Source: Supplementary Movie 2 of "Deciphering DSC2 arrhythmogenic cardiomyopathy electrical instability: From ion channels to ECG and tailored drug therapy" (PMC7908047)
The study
The authors investigate a missense variant of DSC2 (desmocollin 2, a desmosomal adhesion protein) found in a patient with arrhythmogenic cardiomyopathy, using patient-derived cardiomyocytes and zebrafish. In zebrafish they block the orthologue, dsc2l, with morpholinos injected into one-cell embryos.

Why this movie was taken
It is one of a set of high-speed recordings of the living heart at 3 days post-fertilization, comparing an uninjected wild-type embryo with two kinds of morphant. This one is an embryo given the ATG morpholino (10 ng), which targets the dsc2l start codon. It is a single-panel, greyscale transmitted-light view with no fluorescent marker. Recorded at 120 frames per second; the file appears to show each image about twice, and its playback speed relative to real time is not stated. No clock, scale bar or labels. From such movies the authors measured the contractile distance of the atrium and of the ventricle; neither chamber is labelled here.

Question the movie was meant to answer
How does the heart of a dsc2l ATG-morphant beat, and how far do its chamber walls move in each beat?

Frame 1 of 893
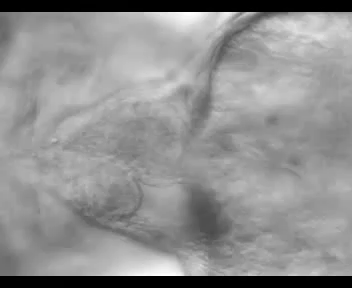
This is the heart of a 3-day-old zebrafish embryo: two muscular chambers in series, lined by endocardium and suspended in the fluid-filled pericardial cavity. Normally, pacemaker cells at the venous inflow fire first; the impulse crosses the atrium, pauses at the atrioventricular canal, then sweeps the ventricle, so the chambers squeeze alternately and push blood toward the head. Gap junctions pass the impulse between cardiomyocytes, while desmosomes and adherens junctions hold the cells together under that pull. The morpholino should block translation of dsc2l, removing a desmosomal cadherin, so the movie tests whether a heart with weaker adhesion still beats regularly and shortens its walls fully. In earlier zebrafish work, dsc2 knockdown disturbed desmosomes and weakened contraction.

Here, one chamber shows a smoothly curved, continuous wall bulging into a clear space that is probably pericardial fluid, bounded by the thin body wall. A larger, grainy region beside it may be the other chamber, but its borders are faint, so I would not yet name atrium or ventricle. The tissue has formed a recognisable chamber without a visible break. One still image cannot tell whether that wall is contracting or relaxing, nor whether the fluid space is abnormally large; the coming wall movement must settle the phase.

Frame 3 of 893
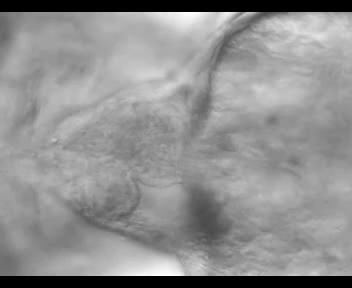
The two chambers have begun to move in opposite senses. The larger, grainy chamber bows its thin lower border farther outward into the fluid space, while the rounded chamber's wall draws in by about half or more of what proves to be its visible stroke. This suggests that the larger chamber is filling and relaxed while the rounded one is actively shortening, its cardiomyocytes probably pulling through calcium-triggered sliding of actin and myosin. The thin border strengthens the case that the larger region is a second chamber. The two walls meet at a notch that could lie near the atrioventricular canal. The thicker rounded wall hints at ventricle and the thin one at atrium, but that is still a guess.

A wall that moves this far this quickly is more likely pulled by its own muscle than pushed by the filling chamber beside it. Both borders stay continuous as they move, but this says nothing yet about rhythm in the morphant.

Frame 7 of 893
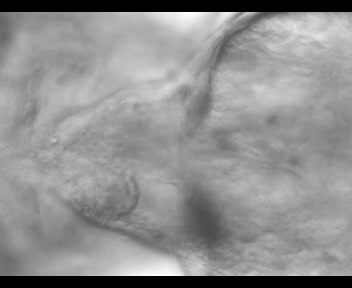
The larger chamber is starting to contract and empty, while the rounded chamber is at the end of its own contraction. The grainy content of the larger chamber, most likely packed blood cells, has begun to clear from its part nearest the yolk, and its thin lower border has lifted and become faint. The rounded chamber's wall went on drawing in just after the last view and has only now begun to move back out, so it is still close to its most contracted. Atrium for the larger, thin-walled chamber and ventricle for the rounded one is the better reading, with the atrium lying on the yolk side. The dark tissue beside the atrium is drawn slightly toward the heart, which fits a wall under active tension.

The atrium is thus squeezing toward a ventricle that has barely started to relax. Normally atrial blood enters a relaxed ventricle, so this beat may fill it poorly, and its muscle may still be refractory. Some of the lost border detail is probably motion blur or focus. Atrial muscle in this morphant can still make a coordinated squeeze, but one contraction says nothing about rhythm.

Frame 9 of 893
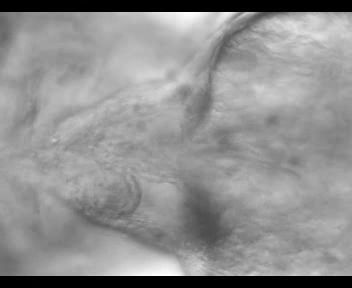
The ventricle has begun to relax and is probably filling while the atrium finishes the fast part of its squeeze. The ventricle's curved free wall has moved outward into the fluid space, through elastic recoil after its own contraction, incoming atrial blood or both. Beside it, the atrium's lower border is a thin continuous line from the notch to the dark tissue on the yolk side, and most of the blood-cell grain has cleared from the chamber. The atrial wall has therefore probably slowed near its most contracted position, when calcium-driven shortening is nearly complete.

The atrial wall remains continuous under load, at least in this plane, but this cannot exclude weakened desmosomes. The ventricle has not yet answered this atrial squeeze with a contraction of its own, so conduction between the chambers is still untested.

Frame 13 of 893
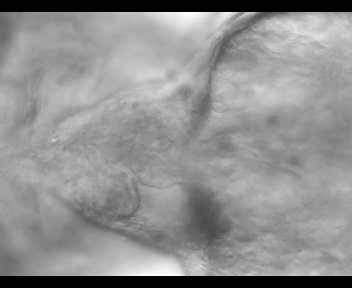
The atrium has switched from squeezing to relaxing and is filling again. Its thin border, nearly flat at the end of contraction, now bows into the pericardial fluid while staying anchored at the notch and on the yolk side. Grainy material, probably blood cells, has returned to the chamber, and the dark tissue beside it has moved back toward the yolk, as expected once the wall stops pulling. Cardiomyocytes are presumably clearing calcium, letting returning blood stretch the wall.

The ventricle's free wall is still moving outward, so the ventricle is relaxing and filling. No ventricular shortening has followed this atrial squeeze, although the atrium is already refilling. Either the delay to the ventricle is long or this impulse did not cross the atrioventricular canal.

The atrium has gone from full to contracted to refilling in about ten file frames, too fast for a zebrafish heart if these were consecutive 120-per-second recordings, so the file has probably skipped images. One cycle cannot establish regularity.

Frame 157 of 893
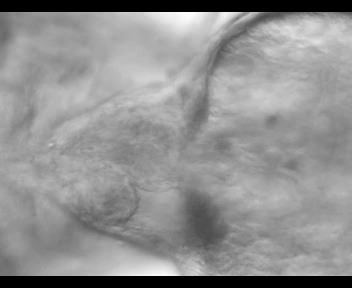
The ventricle beats only once for every two atrial contractions. Since frame 13 the atrium has emptied thirteen times, about every eleven file frames, while the ventricle has completed six contractions, about every twenty-two, and is now beginning a seventh. The most recent pair shows the pattern. At the first squeeze (near frame 142) the ventricle had just ended a contraction, and its wall simply moved outward through atrial emptying and refilling. At the second (near 153) the wall was pushed to its farthest point, and it is now drawing in as the atrium refills. Every second impulse therefore appears to fail at or beyond the atrioventricular canal, a 2:1 atrioventricular block, although wall motion does not record electrical activity directly.

The failing impulse arrives as the ventricle ends its contraction, when its muscle or the canal may still be refractory. In other zebrafish, slow ventricular repolarisation, as in the zERG mutant breakdance, produces the same 2:1 pattern (PMC7844309). Weak coupling through the canal is another possibility.

The ventricle thus receives two atrial squeezes per stroke. Both chambers remain continuous, and the pericardial space has not visibly enlarged. The spacing of each chamber's beats is regular.

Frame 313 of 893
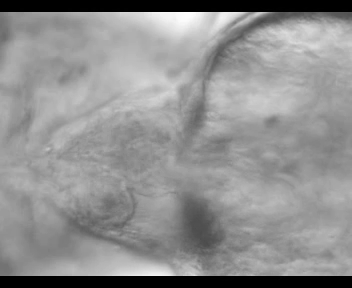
The 2:1 pattern holds without a dropped or extra beat: fourteen atrial squeezes and seven ventricular contractions since frame 157. The latest squeeze is one that conducts. The ventricular wall reached its farthest point as the atrium emptied and is now drawing in while atrial blood returns; the squeeze before it was followed only by outward movement.

This cycle also shows how atrial contraction spreads. As it begins, the stretch of atrial border nearest the yolk lifts while the part beside the notch still bulges, and the dark tissue is pulled toward the heart. The impulse therefore probably starts at the venous inflow and travels toward the ventricle, as pacemaker-driven activation should, although uneven tension along the wall could contribute. The atrium empties abruptly and refills more gradually, alike in conducted and blocked beats.

Atrial muscle thus still conducts and pulls together, and any adhesion defect shows itself, if at all, between the chambers. The block's fixed ratio suggests a stable limit on how often the canal or ventricle can be re-excited. No progressive dilation is visible once a small shift of the embryo is discounted.

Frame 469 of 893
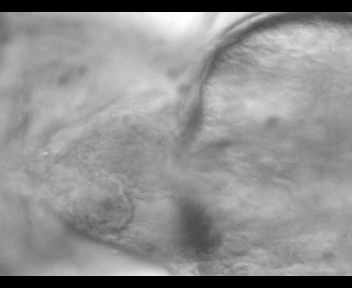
The atrium keeps driving the ventricle at two to one after many more cycles: fourteen atrial squeezes and seven ventricular contractions since frame 313, with no switch to one-to-one and no further dropped beats. The block is therefore a steady state of this heart, not a passing pause.

The atrial wall again shortens first beside the yolk, its border kinking upward there while grainy blood still fills the part nearer the ventricle. Seeing this order in a second cycle strengthens the case for a contraction spreading from the venous inflow, though uneven tension or loss of focus could still contribute.

The latest squeeze is a conducted one: the ventricular free wall reached its farthest point as the atrium emptied and is just starting to draw in. Blood cells are probably almost stationary when the atrium is full, since their grain is sharpest then; they blur at the current moment, as expected if blood is flowing in.

Chamber size and the surrounding fluid space resemble earlier beats, and the atrial cycle is still about eleven file frames.

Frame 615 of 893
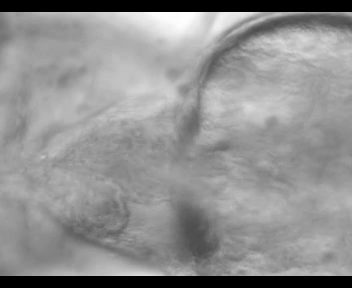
The ventricle is relaxing and filling, not contracting, because the latest atrial squeeze is one of those that fail to drive it. Its wall drew in to its most contracted position near frame 609, just as the atrium began to empty, and it has been moving outward since, while the atrium now refills. Since frame 469 there have been thirteen atrial squeezes and seven ventricular contractions, so the 2:1 ratio is unchanged.

The latest beat adds evidence that atrial contraction spreads from the venous inflow. Blood-cell grain clears first from the part of the atrium nearest the yolk while it is still dense toward the ventricle, then gives way to streaks as the border flattens, probably because blood is being driven through the atrioventricular canal. Loss of focus could mimic part of this. Blocked and conducted squeezes look alike in the atrium, so the failure lies downstream of atrial muscle.

The ventricular wall shows a clearer double contour as it relaxes than when fullest, perhaps because stretch thins or unfolds the wall, though tilt could do the same. Skipped images mean these intervals cannot be turned into a heart rate.

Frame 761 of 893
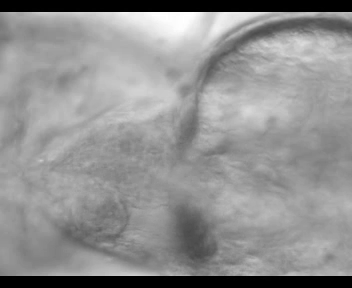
The ventricle has just been driven again: the atrium emptied near frame 757, the ventricular wall reached its farthest point, and it is now drawing in as the atrium refills. The atrial squeeze before that fell at the end of a ventricular contraction and was not answered. The score since frame 615 is thirteen atrial squeezes to six complete ventricular contractions, so the 2:1 block persists.

Atrial muscle beside the yolk again leads the squeeze, its border lifting steeply there while packed blood cells still fill the part toward the ventricle. Its return in another beat makes a wave of activation from the venous inflow more likely than chance local tension. The wave probably still passes between atrial cardiomyocytes through gap junctions. In a patient with a truncating DSC2 mutation, reduced connexin43 accompanied slow ventricular conduction (PMC3085091), so weaker coupling is one candidate for the failure between the chambers, beside slow repolarisation.

The double contour is again clear after a ventricular contraction and fades as the wall reaches its farthest point, so filling changes how the wall appears, whether by stretch or by tilt. No dilation is visible, and the atrial cycle remains about eleven file frames.

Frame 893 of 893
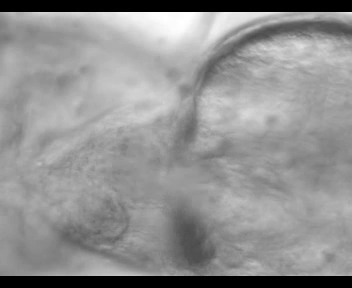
The morphant heart ends the recording still in 2:1 block, with twelve atrial squeezes and six ventricular contractions since frame 761. In the last pair, the first squeeze began near frame 877, when the ventricle was at its most contracted, and the ventricle only relaxed and filled. In the second, the blood-packed atrium shortened first beside the yolk, where its border kinks upward, then quickly emptied, and the ventricular free wall moved to its widest as the blood was probably passed on. The atrium is now starting to refill, its grain blurred, and the ventricle is just starting to draw in.

The nested lines inside the ventricular wall were clearest while the ventricle relaxed between the two squeezes and faded as the second filled it, so they follow filling rather than active shortening; focus could still contribute.

Dsc2l-depleted atrial muscle keeps a regular, spreading contraction to the end, and both chambers stay intact. The visible ventricular stroke is roughly a quarter smaller than at the start, but the embryo has drifted and the wall's focus has changed, so this cannot be called weakening.

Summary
The 3-day zebrafish heart pumps with two chambers in series. Pacemaker cells at the venous inflow normally trigger the atrium, and the impulse then crosses the atrioventricular canal to the ventricle, one ventricular beat for each atrial beat. My chamber names rest on behaviour: the thin-walled, blood-filled chamber beside the yolk is probably the atrium, and the rounded one the ventricle. The faster rate of the chamber beside the yolk supports this.

In this morphant the ventricle contracts only once for every two atrial contractions. The ventricle shortened over frames 1–5. The atrium emptied near 9, as the ventricle began to relax, and no ventricular contraction followed. It emptied again near 20, and this time the ventricle contracted, reaching its most contracted position near 27. The pattern then held to the end: about 80 atrial emptyings, 11.2 file frames apart, and 40 ventricular contractions, 22.4 apart, with no extra or missing beat. The evenly spaced pulses in the kymograph beside the heart follow the atrium alone. Both chambers stayed continuous, without visible progressive dilation.

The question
The movie answers how this heart beats: regularly, but with a 2:1 atrioventricular block. In the study's wild-type movie both chambers share a single cycle of about 10 file frames; the splice-morphant movie shows no sign of a 2:1 rhythm in the moving heart walls. Skipped images do not explain the difference, because both chambers are seen in the same frames.

How far the walls move is answered only partly. The atrial border makes an evident stroke, bowed when full (frames 13 and 157) and nearly flat when empty (frame 9). The ventricle's visible free wall moves between half and two-thirds as far across the frame as the wild-type ventricle's tip, but magnification and orientation may differ. With no scale or known playback speed, absolute distances and heart rate are not available. One embryo cannot show that dsc2l knockdown caused the block or shortened the stroke.

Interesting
First, the unanswered atrial squeeze always falls at the end of a ventricular contraction. The ventricle or canal may then still be refractory: slow ventricular repolarisation gives 2:1 block in zERG-mutant and hERG-blocked zebrafish (PMC7844309). Alternatively, coupling may be weak, since a patient with a truncating DSC2 mutation had reduced connexin43 and slow conduction (PMC3085091). Morpholino toxicity or recording conditions could also contribute. I am confident of the 2:1 motion and unsure of the cause. Voltage mapping would separate long action potentials from failed conduction, and dsc2l mRNA rescue would test specificity.

Second, the atrial border repeatedly lifts beside the yolk before it lifts near the notch (frames 313, 469, 615, 761), and the yolk side empties about two file frames before the ventricular side. This probably reflects activation spreading from the venous inflow, so conduction within the atrium survives. I am fairly sure, though focus or uneven tension could contribute. Calcium imaging would measure the wave's speed.

Third, the atrium squeezes toward a still-contracted or barely relaxing ventricle on every second beat, yet empties visibly as fully as on the others. Some of that blood could go backward toward the veins. My confidence is low. Tracking fluorescent red blood cells at the inflow and canal would show the direction of flow.

